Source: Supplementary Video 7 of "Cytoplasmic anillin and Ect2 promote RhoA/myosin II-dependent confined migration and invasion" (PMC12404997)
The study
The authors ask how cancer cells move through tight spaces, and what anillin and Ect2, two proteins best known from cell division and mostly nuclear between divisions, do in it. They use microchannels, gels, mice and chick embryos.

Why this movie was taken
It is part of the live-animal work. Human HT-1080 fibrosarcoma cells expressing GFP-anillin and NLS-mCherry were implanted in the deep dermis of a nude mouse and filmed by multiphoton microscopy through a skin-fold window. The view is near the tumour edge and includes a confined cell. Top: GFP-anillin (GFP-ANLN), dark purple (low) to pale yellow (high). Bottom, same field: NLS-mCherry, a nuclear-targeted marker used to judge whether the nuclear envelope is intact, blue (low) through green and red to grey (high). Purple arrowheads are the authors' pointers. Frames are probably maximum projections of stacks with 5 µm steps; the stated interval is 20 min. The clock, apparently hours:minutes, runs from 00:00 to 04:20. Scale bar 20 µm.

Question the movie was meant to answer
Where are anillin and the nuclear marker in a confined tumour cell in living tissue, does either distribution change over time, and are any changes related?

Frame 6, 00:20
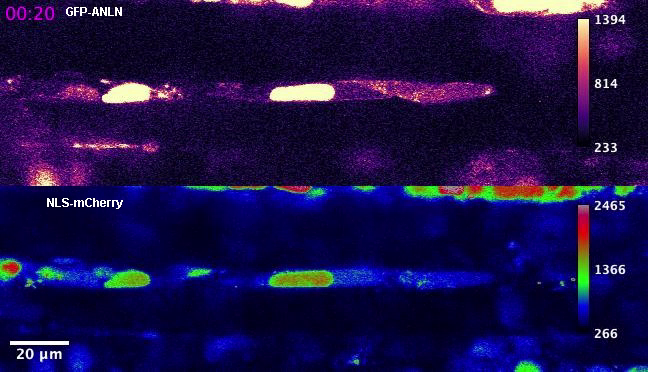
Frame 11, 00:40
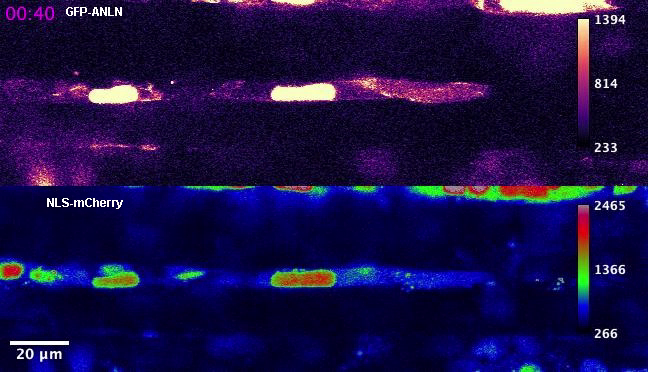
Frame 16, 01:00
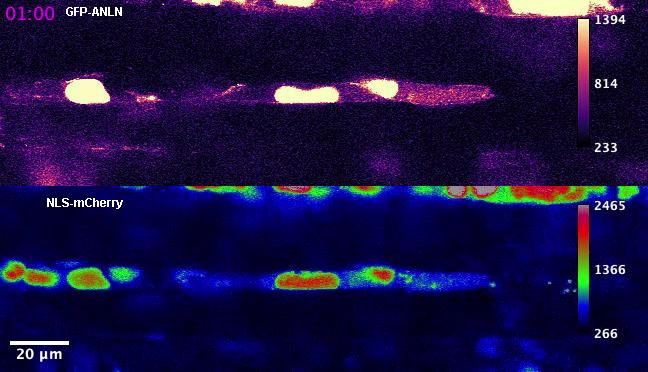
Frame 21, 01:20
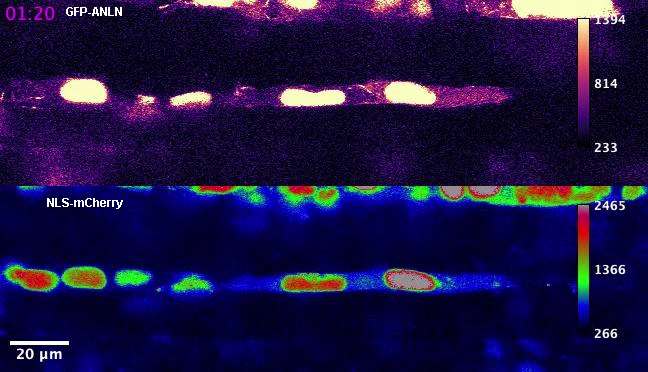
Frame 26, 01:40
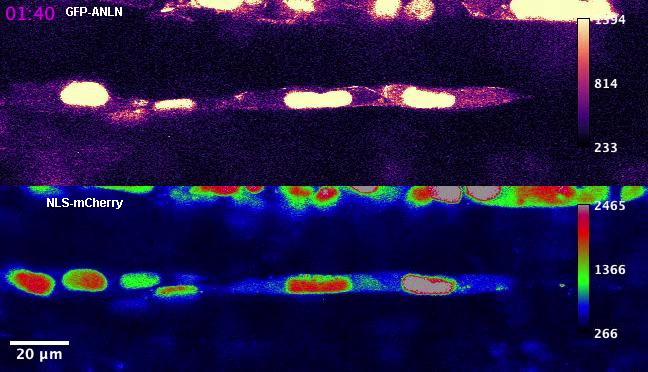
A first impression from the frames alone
The leader's nucleus may have squeezed past the follower, denting the nucleus that later leaks. Seen: the leader's nucleus first shows at 00:40-01:00 right beside the follower's front end, then moves away steadily. Extrapolating that path backward places it alongside the follower's nucleus shortly before. At 01:00 the follower's nucleus shows a waist or dent on one side, which persists to about 01:40. Its cytoplasmic NLS-mCherry strengthens from 01:40. Inference: one tumour cell overtaking another in a shared gap could compress the neighbour's nucleus and help open its envelope, so the confinement would come partly from other cells and not only from tissue. Against it: a bright leader nucleus should have shown in a maximum projection unless it lay outside the stack, and faint haze in front of the follower predates the dent.

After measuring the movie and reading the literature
Dented nucleus, but overtaking squeeze not supported
In one tumour cell the nucleus became dented 20 to 40 minutes before its nuclear marker began to rise behind it, but the dent travelled with the nucleus and was deepest when the neighbour's nucleus was already ahead, so a squeeze by that neighbour is not supported, although depth could not be checked.

The claim is that a leading tumour cell squeezed past the one behind it and dented the nucleus that later leaks. The deciding test, depth in the raw stacks, cannot be run. Those that could be run mostly went against it, in one cell pair, in one movie.

Two parts of the observation hold. The leader's nucleus appears at 01:00 just ahead of the follower's and moves off at about 6 µm per 20 min. The follower's nucleus gains a one-sided dent: 0.65 µm at 00:20, 0.90 at 00:40, 1.57 at 01:00, 1.11 at 01:40. Marker behind the nucleus is flat until 01:00 and rises from 01:20, though nuclear marker does not fall until after 02:20, so this early rise is not secure as leak.

A dent pressed by a passing nucleus should be deepest alongside it. Here it deepens as the leader moves away, and at its peak lies about 20 µm behind the leader's visible nucleus, or about 12 µm if part is hidden (inference). It stays at mid-nucleus over about 14 µm of travel. From 01:00 to 01:40 GFP in the pocket is at the follower's cytoplasmic level, and at 01:00 the cell edge above it is nearly straight. Nuclei side by side are seen at 0 of 14 time points.

Some measurements favour the squeeze. The dent grows while the leader emerges; extrapolation puts the leader's rear beside the follower's front half at 00:00–00:20; and pocket GFP then is as high as the leader's or higher (7 pixels beside a saturated nucleus). An imprint made out of view could persist. Early brightening of nuclei and loss of bottom cells suggest instead that the imaged slab shifted and the leader rose into view; this is inference.

Marker was already raised in front at 00:00, and Fig. 4e starts at a ratio of about 2, below the authors' 2.5 cut-off. Of three other in vivo movies none shows overtaking, dent and leak; one, Video 8, shows a waisted nucleus without visible passer or obvious leak, judged by eye.

An mCherry-bright, GFP-dim patch lies over the dent from 01:00 to 01:40 but spreads beside its centre. It may be a nuclear bulge, another object or a projection effect; this is untested.

The nearest paper opened reports neighbour-driven nuclear strain and ruptures in monolayers. Overtaking in tissue would be new, but is not shown here.

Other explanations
1. Leader nucleus squeezed past and dented the follower (first reader), ~15%. For: close in time; extrapolating its rear edge back gives x~325 at 00:20 and ~307 at 00:00, overlapping the follower's front half (to x334/331); pocket GFP 680/787 at those times. Against: dent deepens from 0.65 to 1.57 um while the leader moves away; straight cell edge; pocket GFP at follower level from 01:00; no bright nucleus beside the follower at 00:00-00:40.
2. A third object, mCherry-bright and GFP-dim (another nucleus, or debris), lies in or over the pocket, ~18%. For: such cells exist in this movie; speckled upper rim; mCherry not limited to the dent centre. Against: keeps its place on the nucleus over ~14 um; continuous cell outline.
3. Depth shift or tilt makes the apparent dent (5 um steps, saturated GFP, channels in consecutive scans), ~17%. For: nuclei brighten from 00:00 to 01:00. Against: dent over 1 um at three consecutive time points (01:00-01:40) and also in mCherry (1.7-2.4 um at a high threshold).
Whatever made the dent, its link to leak is only order in time in one cell, and front haze predates it.

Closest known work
Nearest opened: PMC10156599 (keyword passages): in monolayers nuclei deform with strains imposed by the relative motion of neighbours, and fluidised monolayers show envelope ruptures with 3NLS-EGFP leak. Same: neighbour motion, nuclear deformation, rupture. Differs: collective epithelium in vitro. What would be left as new is one cell overtaking another in living tissue, which this movie does not show.
PMC12404997 (opened): source; same cells, leak measured, confinement ascribed to tissue.
PMC9376816 (keyword passages): nuclei form deep local invaginations round posts and rupture rarely (~5%); a dent need not cause rupture.
PMC12410839 (keyword passages): confined strands; passages found did not address overtaking or nuclei.
Not opened, listing only: PMC13761373 (nuclear blebs predominantly form first, then rupture); PMC13661264 (in vivo neural crest leaks under confinement without rupture).
8 searches found no report of a single passing cell denting a neighbour's nucleus before leak in tissue.

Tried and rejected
Backward extrapolation of the leader: overlaps the follower's front half only at 00:00-00:20, when the dent is 0.46-0.65 um. Fixed tissue obstacle: rejected, the dent moves with the nucleus. Leader's tail in the dent: not seen from 01:00 on; not excluded at 00:00-00:20. Uniform channel offset as source of the mCherry patch: unlikely, since the nuclear ends are dark just above the GFP edge at 01:00-01:20. Solidity across movies: uninformative, masks merge cells. Dent depths at 03:20-03:40 and rear cytoplasm after ~03:00 discarded: a cell arrives from behind. Intensities are colour-bar decodings of compressed video with saturated GFP nuclei: approximate.

